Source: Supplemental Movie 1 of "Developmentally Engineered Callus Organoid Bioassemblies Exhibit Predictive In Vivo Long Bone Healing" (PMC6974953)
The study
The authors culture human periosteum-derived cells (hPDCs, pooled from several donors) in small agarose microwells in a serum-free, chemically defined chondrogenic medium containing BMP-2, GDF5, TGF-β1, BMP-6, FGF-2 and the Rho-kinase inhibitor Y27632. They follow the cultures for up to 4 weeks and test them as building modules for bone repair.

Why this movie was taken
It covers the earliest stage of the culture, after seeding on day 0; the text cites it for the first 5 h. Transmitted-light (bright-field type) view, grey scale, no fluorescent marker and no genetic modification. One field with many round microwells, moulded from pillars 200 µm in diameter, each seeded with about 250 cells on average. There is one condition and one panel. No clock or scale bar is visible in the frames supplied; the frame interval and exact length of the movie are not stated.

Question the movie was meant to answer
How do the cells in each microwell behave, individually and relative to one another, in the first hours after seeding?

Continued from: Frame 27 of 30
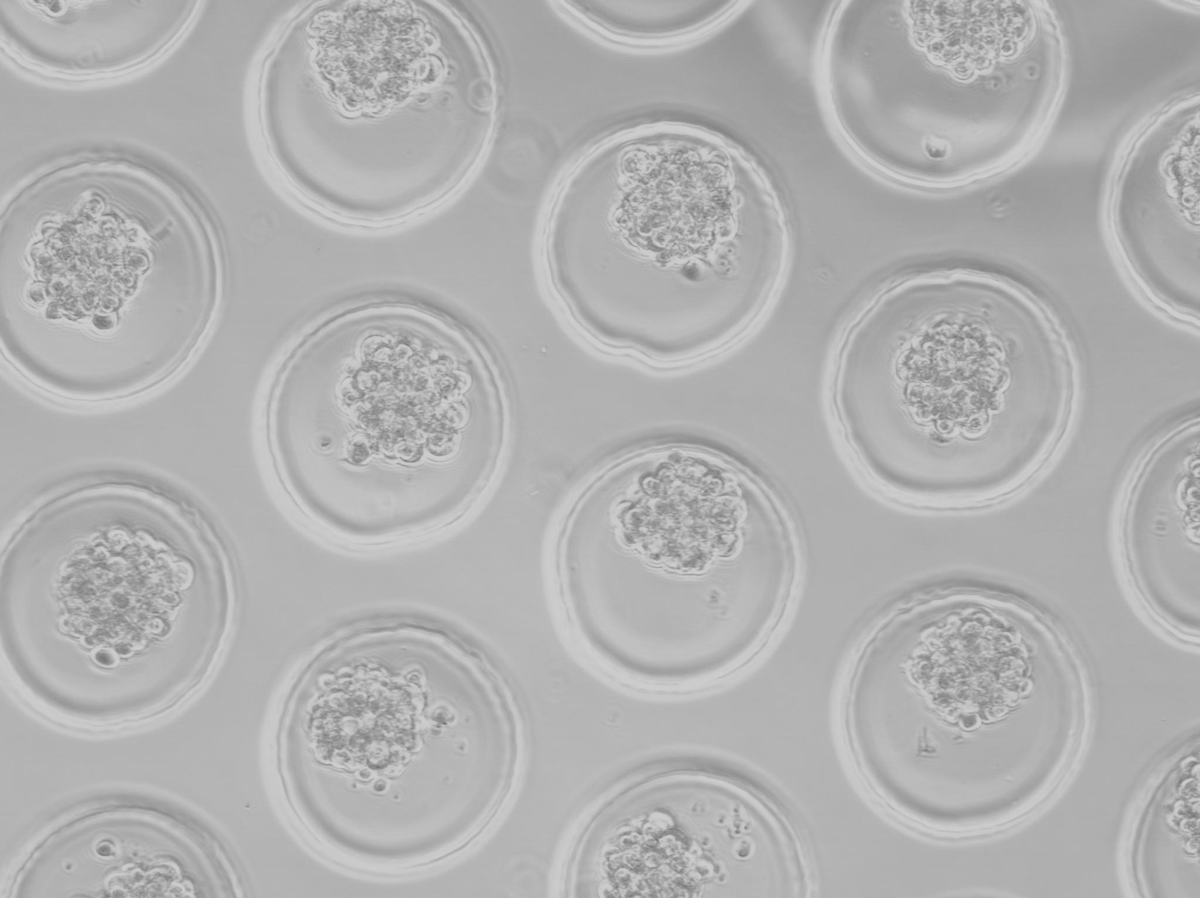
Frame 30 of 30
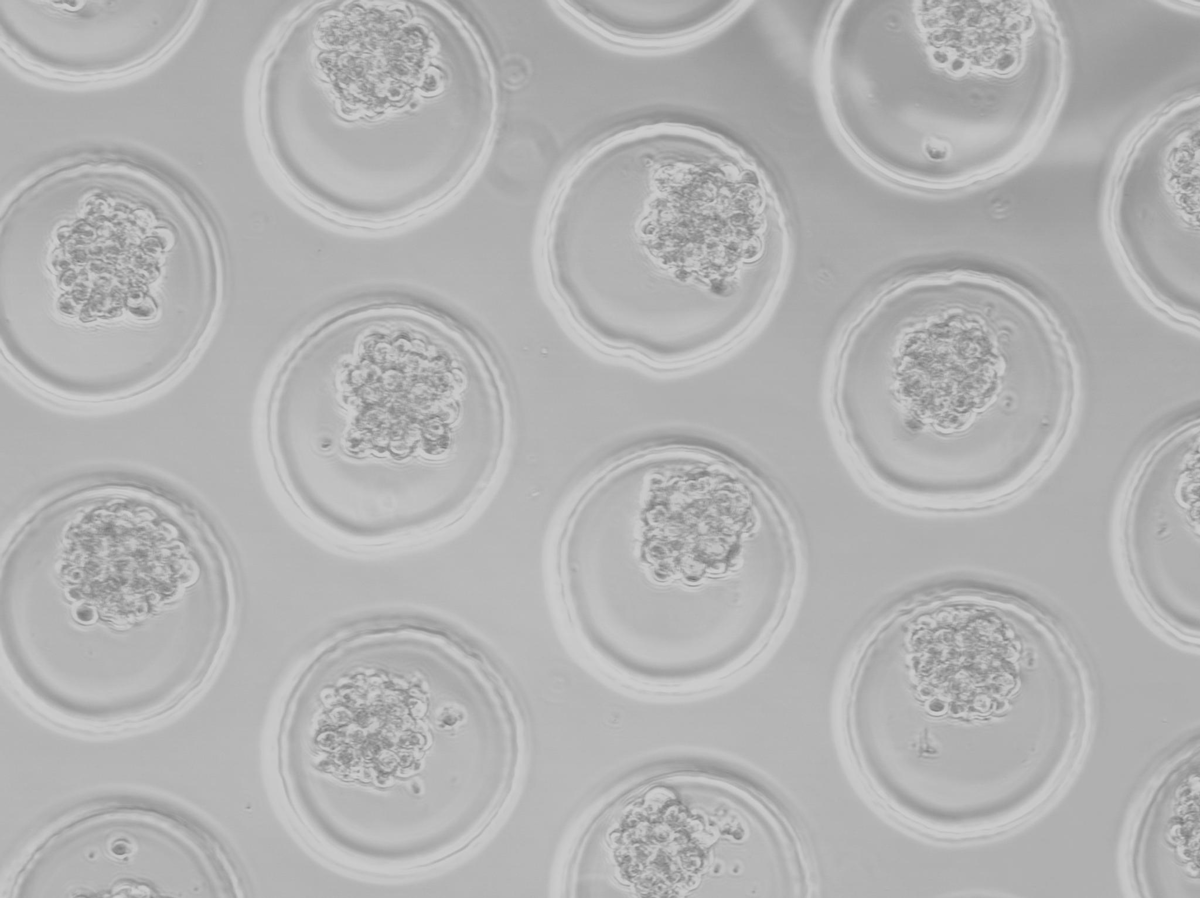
The progenitor groups end the movie cohesive but still remodelling: their contacts hold each mass together without yet fixing its shape or giving it a smooth surface. The central group has largely drawn in its corner of cells, yet its flanks are now pinched into a waist above a broad base. That change persists when the group's turning is allowed for, so cells have probably shifted within it, unless it also rolled. The lower-central group, round a moment ago, has become blocky without visibly shedding cells; its surface pattern is poorly preserved over two of these steps, as expected if neighbours changed places or a lopsided mass rolled to show another side.

The middle-right group keeps turning the same way, and the dark body on its margin has moved with it to the lower-left flank, still attached and still outside. Weak attachment also fails: in the lower-left-central well, the dark body at the arm's tip now lies free beside the compact main mass. Strays next to the upper-central group are no longer distinct, either taken up or hidden as the group moved against the wall.

Aggregation thus proceeded with Y27632 present, but maturation into cartilage-like tissue is not shown here.

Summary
Human periosteal progenitors assemble by replacing lost substrate adhesion with adhesion to one another. Agarose offers their integrins little grip, so neighbours probably bind through cadherins and leftover integrin-matrix contacts, then tighten under cortical tension; none of these molecules is visible here. The frame interval is unstated, so times are frame numbers.

At frame 1, rounded cells lay in loose, ragged crowds filling much of each well. By frame 7, most groups had closed their gaps and pulled into dense, often angular or notched masses covering about 70% of their starting area. Contraction continued at a similar proportional rate to about frame 11 (near 55%), then levelled off (about 51% at frame 15), when a typical group spanned a little over half the well's width. From frame 15 to 30, footprints fell only to about 43% while outlines kept changing. Groups then moved increasingly as units, turning with many surface cells in place from frame to frame, though some also changed shape. At frame 30, they were cohesive but bumpy, with individual surface cells still distinct. Stacking, as well as tighter contacts, probably reduced the footprint. Cartilage differentiation is not shown.

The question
The movie answers the collective part clearly: cells in each well that can be followed gather into one main cohesive group, in a fast phase (frames 1 to about 11) followed by slow compaction, reshaping and turning. If the 30 frames span the cited 5 h, the fast phase lasted roughly 2 h. Wells differ in timing and shape.

It answers the individual part only partly. Visible cells stay rounded and do not spread. Early on, cells change places so much that a group's pattern cannot be matched between frames; later it often can. Some peripheral or late-arriving cells join, some stay at the margin and a few remain free, as in the upper-right well at frames 23 and 30. Without labels, single cells cannot be followed inside a group, and active motility cannot be separated from drift. Adhesion molecules, viability and the effect of Y27632 remain untested; in other cell types the inhibitor slows cell sorting [PMC10403547].

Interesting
1. Whole groups turn. The middle-right one rotated about 50° in one direction over frames 23–30, carrying a dark body on its margin, while the lower-right one rocked back and forth. I am confident of the turning but not its cause: traction by cells, flow or tilt. Beads in cell-free wells would report flow, and a myosin inhibitor would test traction. Turning in the plane does not explain the central group's waist at frame 30, which needs rearrangement or rolling; three-dimensional imaging of sparsely labelled cells would decide.

2. Round bodies stand out at several margins at frame 30, including the upper-left, lower-left and lower-right groups. They could be dying cells being expelled, cells rounding for division, or late joiners. Confidence in any one is low. Live viability and DNA dyes, plus tracking, would distinguish them.

3. At frame 1, some wells hold granular bodies much larger than their neighbours. They could be enlarged cells, or clumps left by incomplete dissociation that seed aggregation. I am confident of the size difference but unsure of their identity. Nuclear and membrane staining would identify them; comparing filtered with unfiltered suspensions would test seeding.

